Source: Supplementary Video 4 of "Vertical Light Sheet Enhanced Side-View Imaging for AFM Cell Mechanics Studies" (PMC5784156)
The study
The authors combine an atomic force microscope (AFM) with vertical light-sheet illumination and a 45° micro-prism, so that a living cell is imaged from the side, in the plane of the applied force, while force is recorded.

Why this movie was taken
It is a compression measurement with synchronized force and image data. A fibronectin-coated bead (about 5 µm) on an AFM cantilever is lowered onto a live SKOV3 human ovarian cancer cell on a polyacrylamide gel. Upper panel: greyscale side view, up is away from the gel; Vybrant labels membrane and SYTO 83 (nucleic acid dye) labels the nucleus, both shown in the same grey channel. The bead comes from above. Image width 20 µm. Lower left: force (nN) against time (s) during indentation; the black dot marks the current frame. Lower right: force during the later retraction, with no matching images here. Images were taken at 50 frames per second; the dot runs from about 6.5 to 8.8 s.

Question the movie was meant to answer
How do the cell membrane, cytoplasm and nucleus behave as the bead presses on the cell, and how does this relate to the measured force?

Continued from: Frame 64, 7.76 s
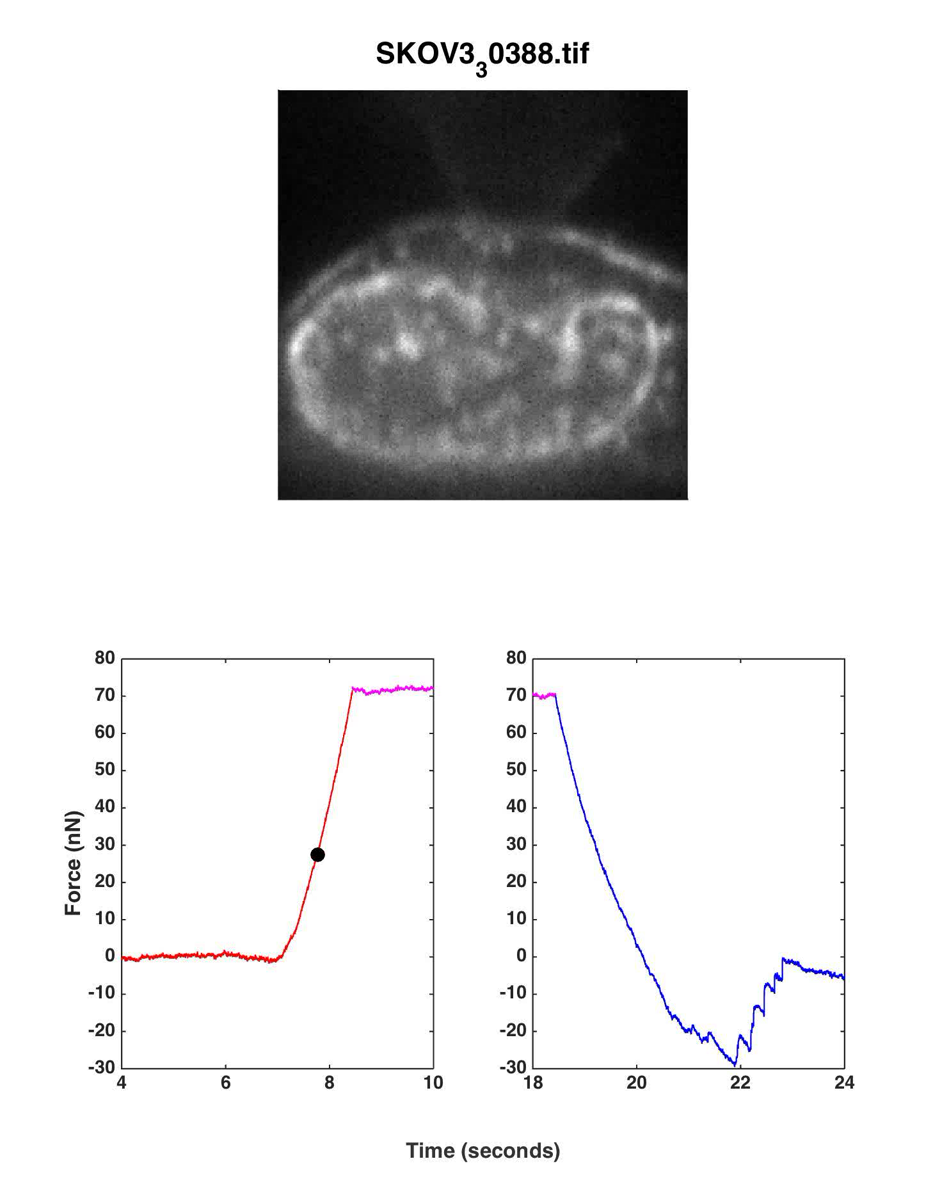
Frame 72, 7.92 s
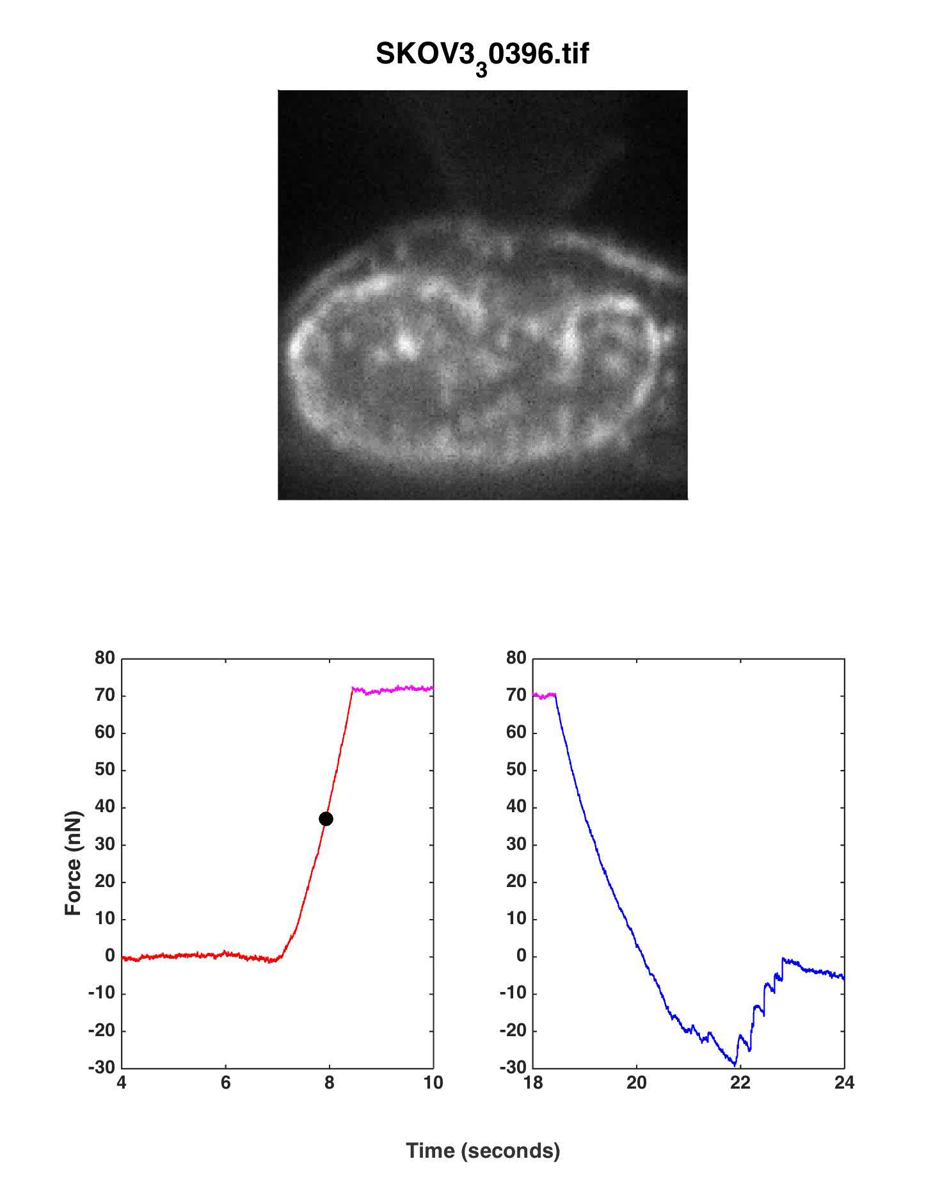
The SKOV3 cell keeps yielding, and its nucleus is compressed further. The membrane under the bead sinks by roughly 0.3 µm and its puncta by about 0.2 µm. The upper nuclear rim and fold floor follow by about 0.09 µm and the lobe by about 0.05 µm. The lower rim descends less under the main body, about 0.02 µm, but by about 0.06 µm under the lobe, so the lobe is mostly carried downward while the main body is squeezed. Such sinking could be compression of basal cytoplasm or of the gel beneath that side.

The bead is centred roughly above the nuclear fold, where the cytoplasm is deepest. This pocket absorbs part of the indentation and could spread the load over both shoulders of the nucleus. The fold's two walls have moved apart by about 0.15-0.18 µm since contact, so the crease is opening rather than closing.

Force climbs smoothly from about 27 to 37 nN, at roughly 60 nN/s. This modest steepening is close to what a widening spherical contact predicts, though growing nuclear support or slow-draining cytoplasm could contribute. With no force drop or visible bleb, there is still no sign of rupture.

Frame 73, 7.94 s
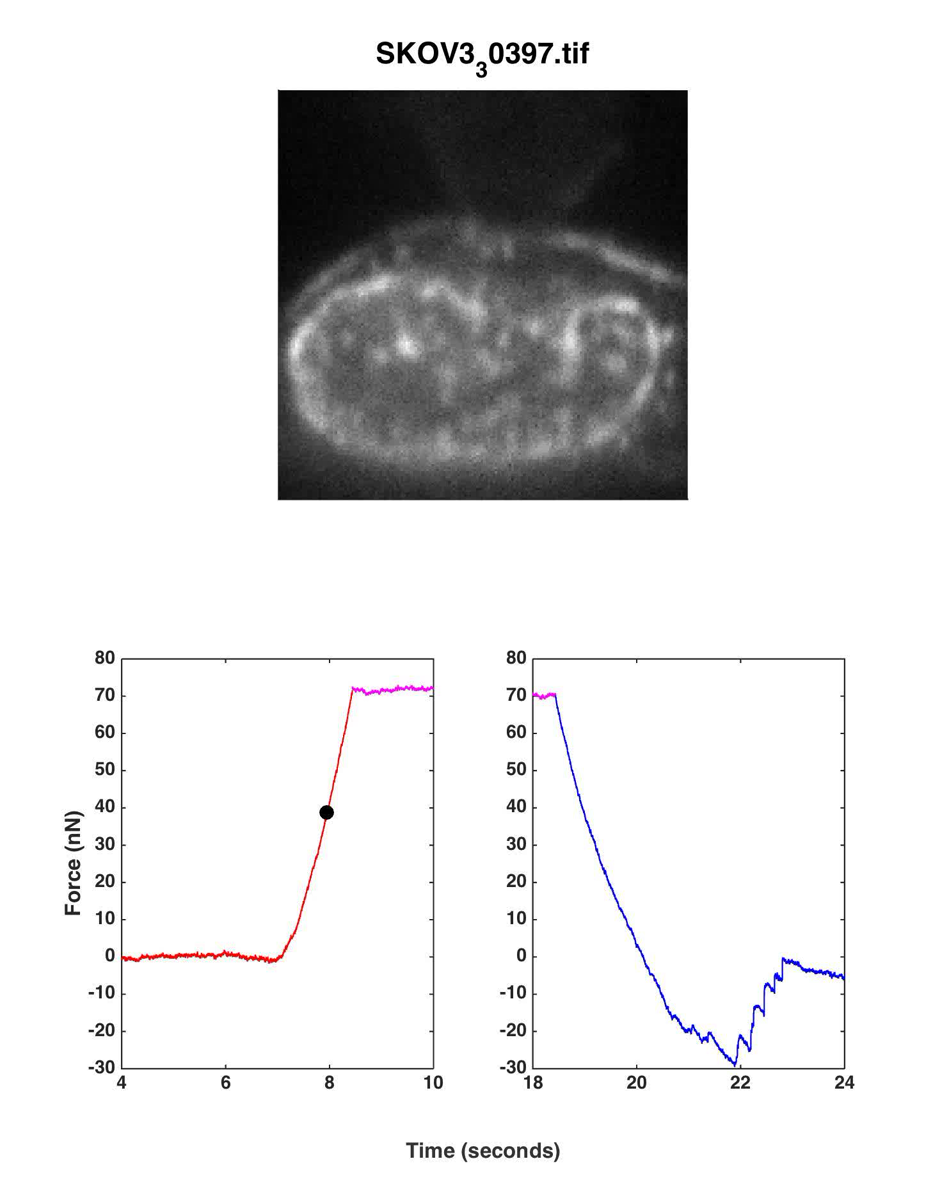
The SKOV3 cell simply carries slightly more load, with no visible change of shape. Force rises from about 37 to 38-39 nN, roughly 40 nN above the contact baseline. The flattened membrane under the bead, its puncta, the nuclear rim and fold, and the lower boundary all stay within frame-to-frame flicker. In 20 ms the bead advances only about 0.03 µm, well below what one frame step resolves, so this stillness does not mean that the nucleus is spared; it is already about 0.2 µm shorter than at contact.

The response over such a step is probably passive. In other cells, actin and myosin turn over in seconds or longer, and fluid takes about a tenth of a second or more to redistribute over micrometre distances (about 0.2 s is estimated for HeLa cells, PMC13008352). Existing cortex, cytoplasm and nucleus must therefore take up the extra load almost as they stand. The smooth rise gives no sign of rupture or slip.

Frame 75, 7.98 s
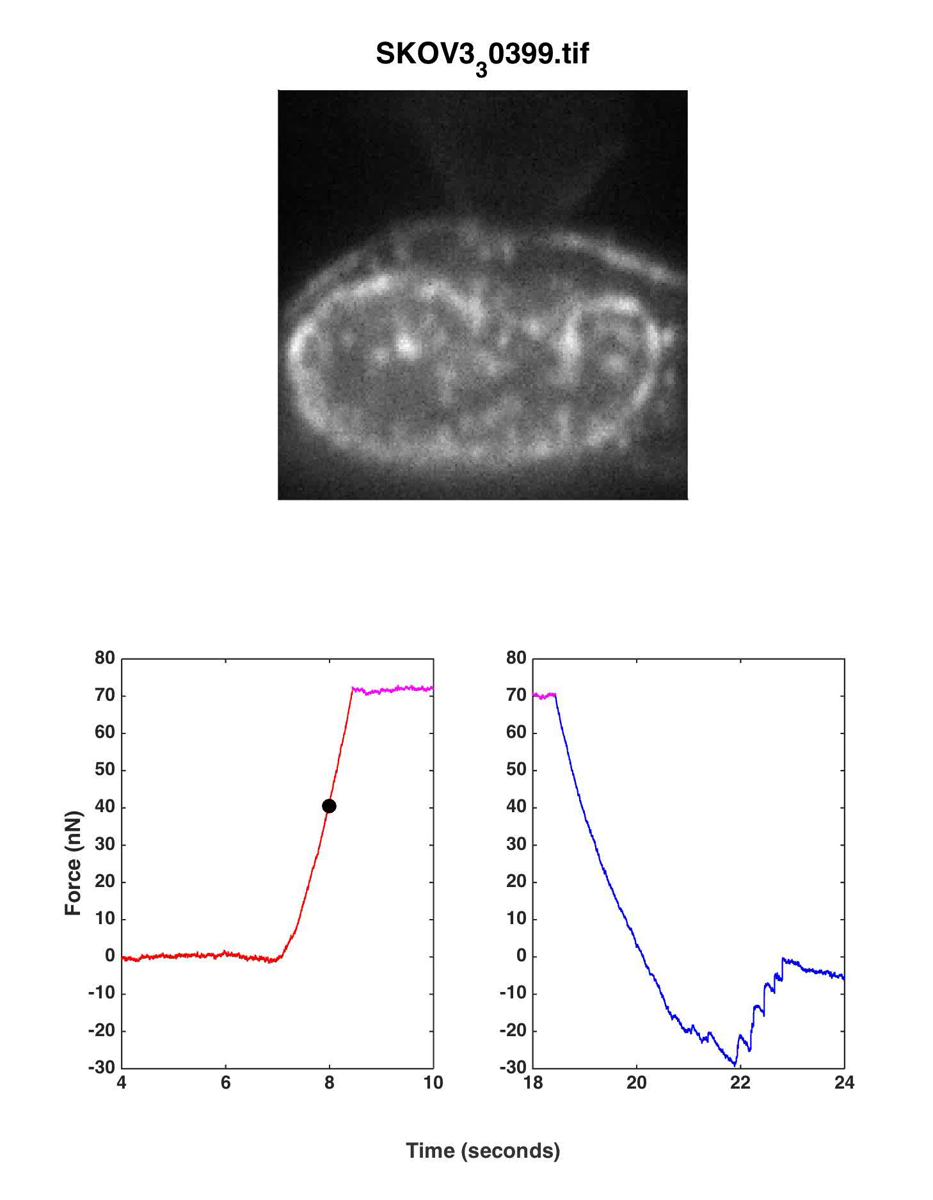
The SKOV3 cell takes up about 2 nN more over 40 ms with very little change of shape. Force climbs smoothly from about 38-39 to 40-41 nN, close to the preceding 50-60 nN/s. Over so short a step the membrane under the bead, its puncta, the nuclear rim and fold, and the lower boundary barely leave frame-to-frame flicker. There is no sign of rupture, slip or sudden nuclear engagement.

The accumulated load is more telling than this step. The bead has pressed in by roughly 1.5 µm, so about 40 nN spread over a contact of about ten square micrometres gives a mean pressure of a few kilopascals. In other cells, cortical tension alone typically balances much less at this curvature. Deeper layers therefore probably share the load, and the images agree: since contact the cytoplasm between puncta and fold has thinned by about 0.5 µm, and the nucleus has lost about 0.26 µm of height, or 3%, while widening by nearly 0.2 µm. The lower rim has sunk by 0.1-0.2 µm, so basal cytoplasm or gel is yielding too.

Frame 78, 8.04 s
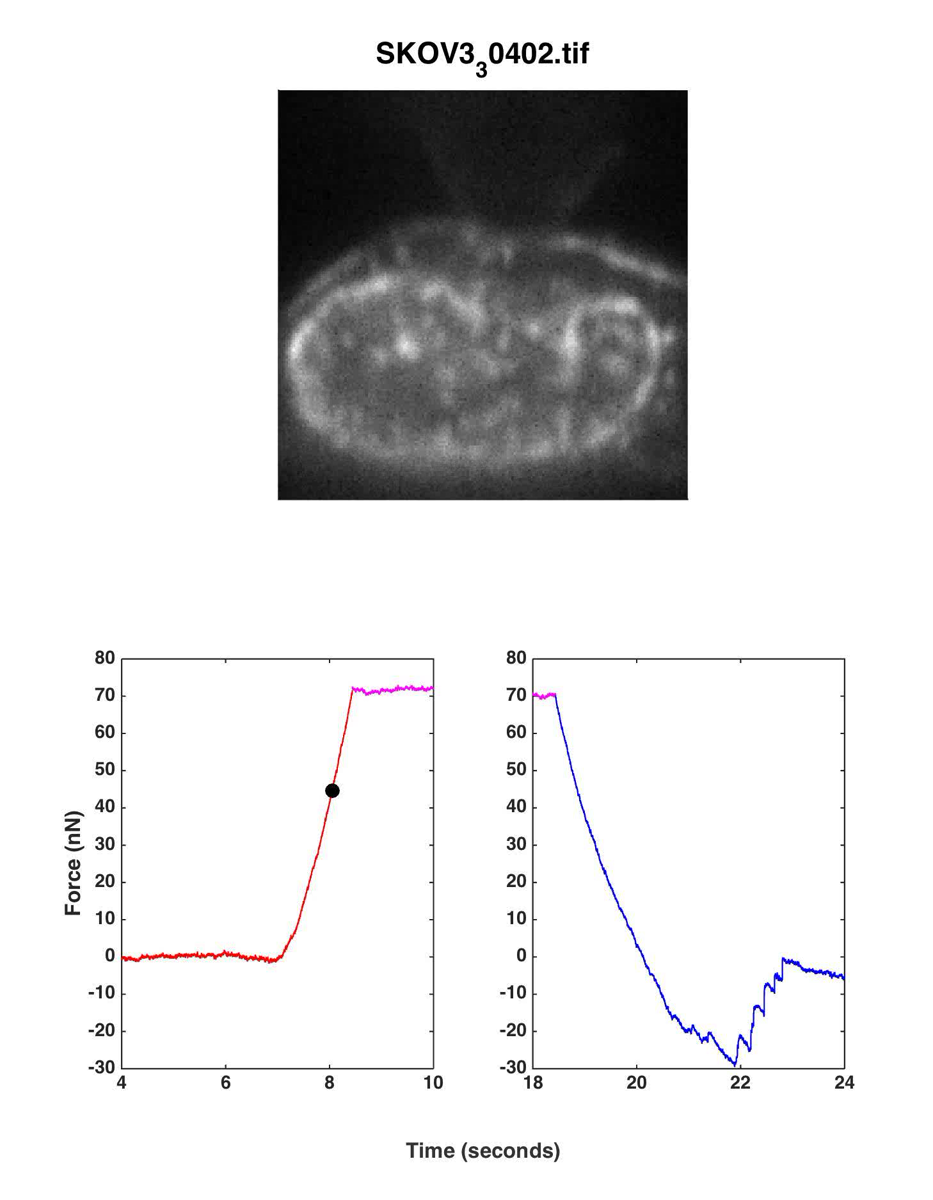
The SKOV3 cell takes up another 4 nN in 60 ms as its layers go on yielding together. Force climbs smoothly from about 40-41 to 44-45 nN, roughly 65 nN/s and at most slightly steeper than before. The bead advances by about 0.1 µm; the puncta beneath it sink by nearly as much, about 0.09 µm, and the nuclear rim, fold and lobe by about 0.03 µm. The cell body now follows the bead closely, and roughly a third of the local movement passes on to the nuclear surface.

The membrane is faint directly under the bead, between the crown and the small-lobe flank, so the contact surface cannot be traced closely there. Weak signal at the bead is probably optical; a tear is not indicated, since the load shows no drop and no cytoplasm is seen escaping. A continuous cortex and cytoplasm are therefore probably still carrying load downward to the nucleus, although how much of the force it supports cannot be read from displacement alone.

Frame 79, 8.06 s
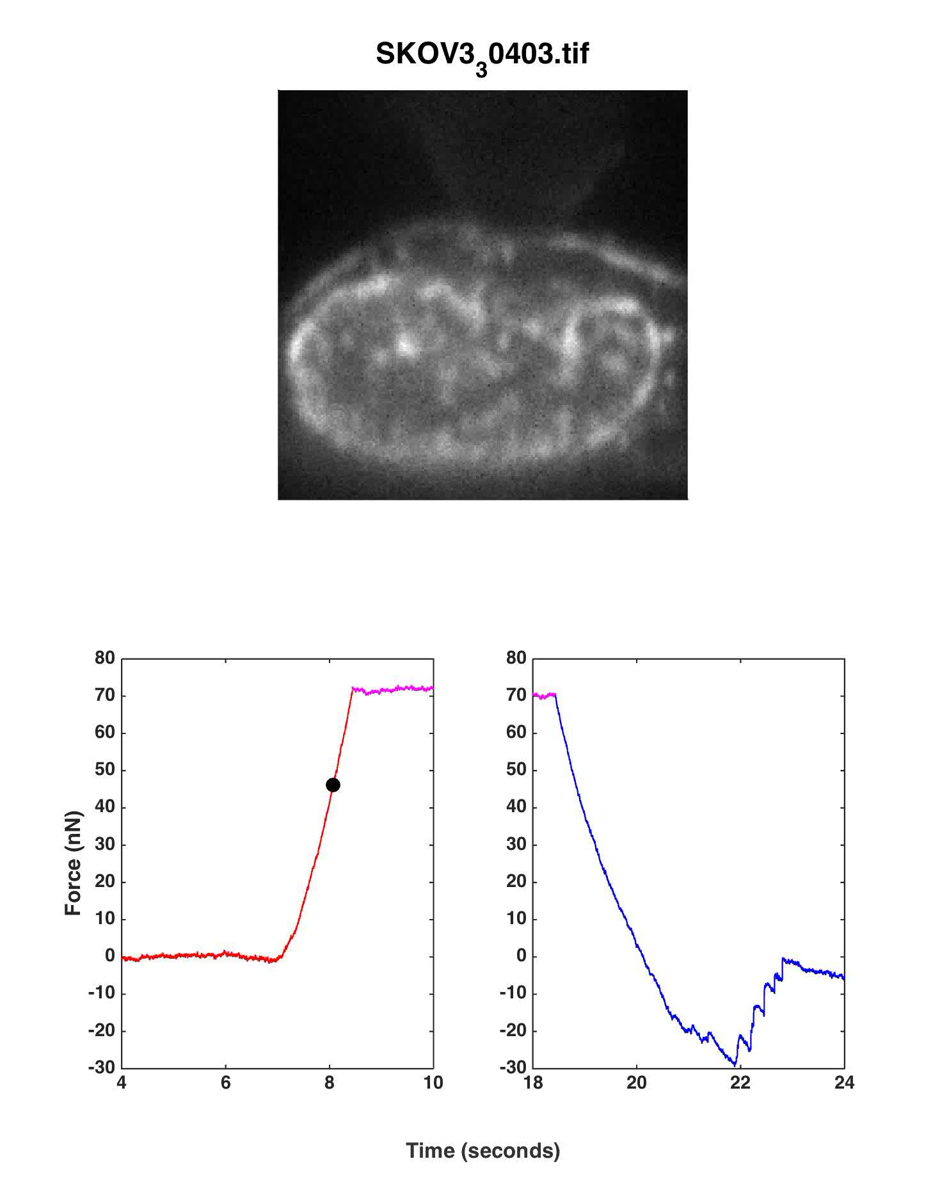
The SKOV3 cell takes up about 1.5 nN more in 20 ms without a resolvable change of shape. Force reaches about 46 nN at a rate similar to the preceding 65 nN/s, with no drop to suggest rupture or slip. The flank membranes, the puncta under the bead, the nuclear rim, fold and lobe, and the lower boundary all stay within frame-to-frame flicker.

The absence of bulging flanks, noted earlier, says little about whether cytoplasm is flowing aside. With the bead roughly 1.7 µm in, it displaces only about 15-20 µm³, probably around 1% of a cell this large. Spread around the cell, that volume would raise the surface too little to see. Cytoplasm could therefore be draining sideways from beneath the bead. It need not account for all the indentation, because the nucleus has also lost about 0.3 µm of height since contact and spread by about 0.2 µm in this plane.

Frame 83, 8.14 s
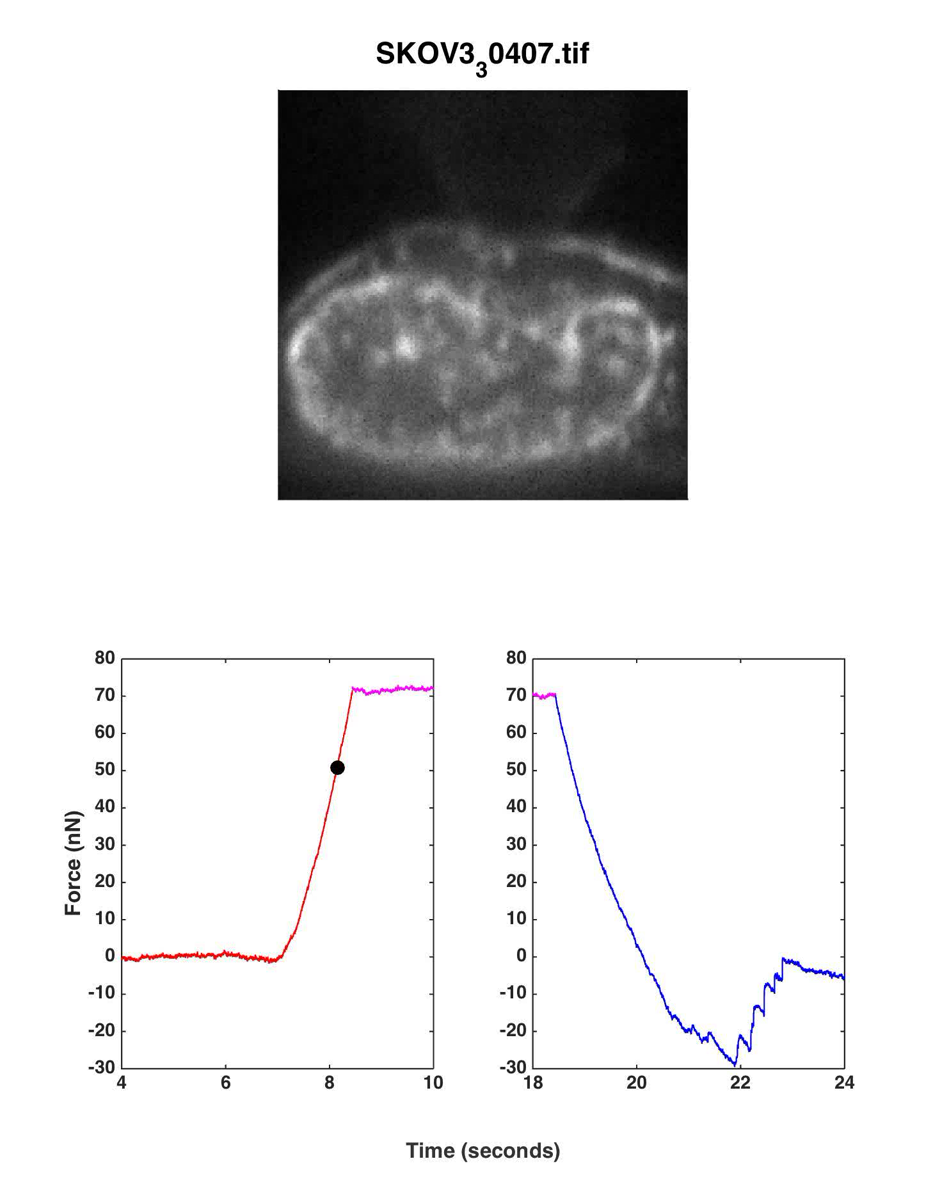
The SKOV3 cell takes up about 5 nN more in 80 ms as bead, cytoplasm and nucleus keep moving down together. Force climbs smoothly from about 46 to 51 nN, close to the earlier 60-65 nN/s, with no drop to suggest cortical rupture or slip. The puncta sink by about 0.11 µm, the upper nuclear rim and fold by about 0.05 µm, and the lower rim by no more than about 0.03 µm.

Spots inside the nucleus show that its interior deforms as well as its envelope. Since contact the spots at the fold floor have descended by about 0.55 µm, those in mid-nucleus by about 0.36 µm and the lower rim by 0.1-0.2 µm. The strain is thus spread through chromatin rather than confined to the lamina, and totals nearly 4% of a height of about 9 µm. Softer cytoplasm above takes more: the stretch between puncta and fold has thinned by 0.6 µm. The nucleus therefore deforms less readily than the layer above it, which fits a stiffer body supporting part of the load.

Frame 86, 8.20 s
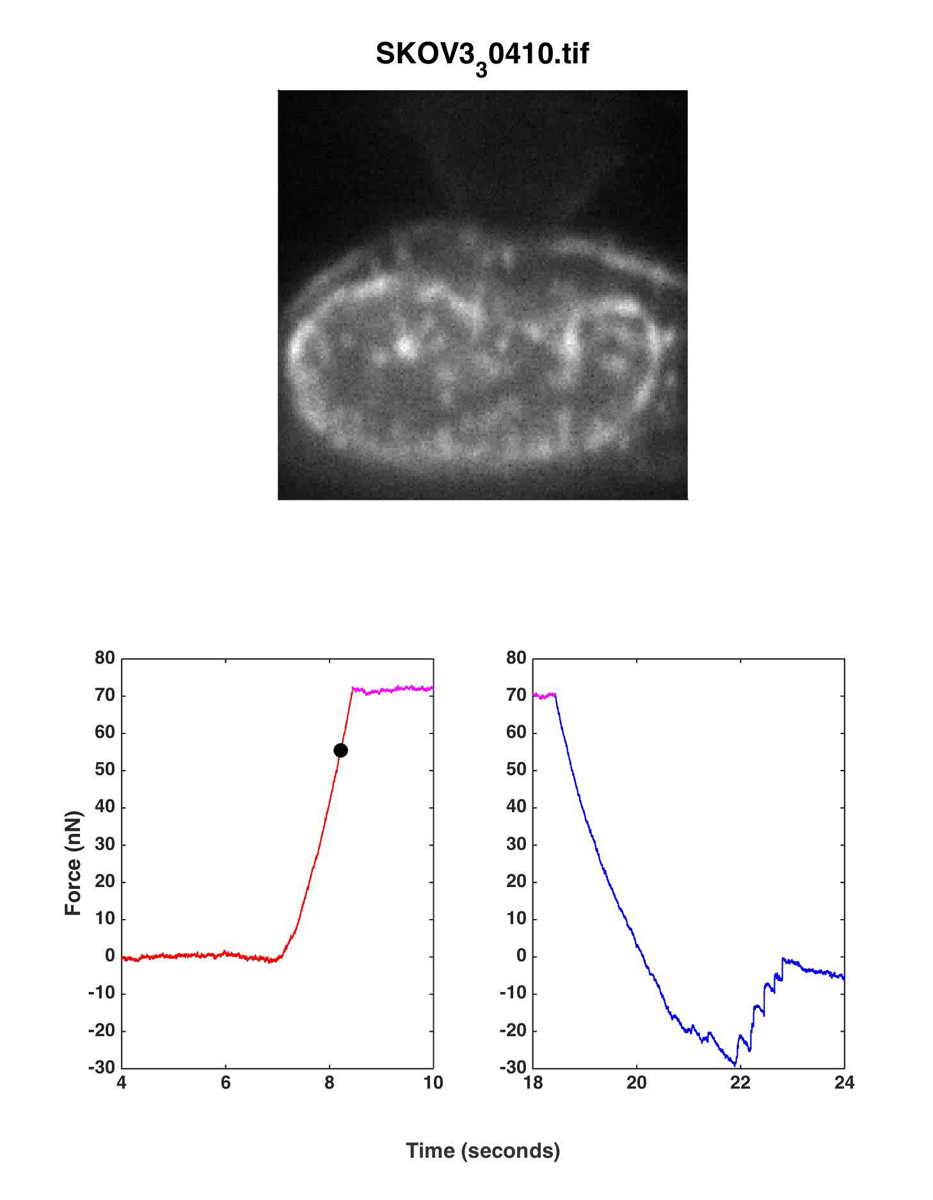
The SKOV3 cell takes up about 4-5 nN more in 60 ms, and the layers already engaged simply carry more load. The puncta under the bead sink by nearly 0.1 µm and the nuclear rim and fold by about 0.03 µm, continuing at the same pace as before; the internal spots and basal boundary shift by 0.02 µm or less.

Force climbs smoothly from about 51 to 55-56 nN, at roughly 70 nN/s. A sphere pressed steadily into a uniform elastic body since contact near 7.0 s would give about the same at this load. The whole cell can therefore still be described by one effective stiffness here, with no abrupt transition to a stiffer nucleus. Instead the nucleus has been loaded gradually: since contact its loss of height has grown almost in proportion to force, reaching about 0.35 µm. That is what would be seen if nucleus, cytoplasm and cortex bear load together from early on, rather than one after another.

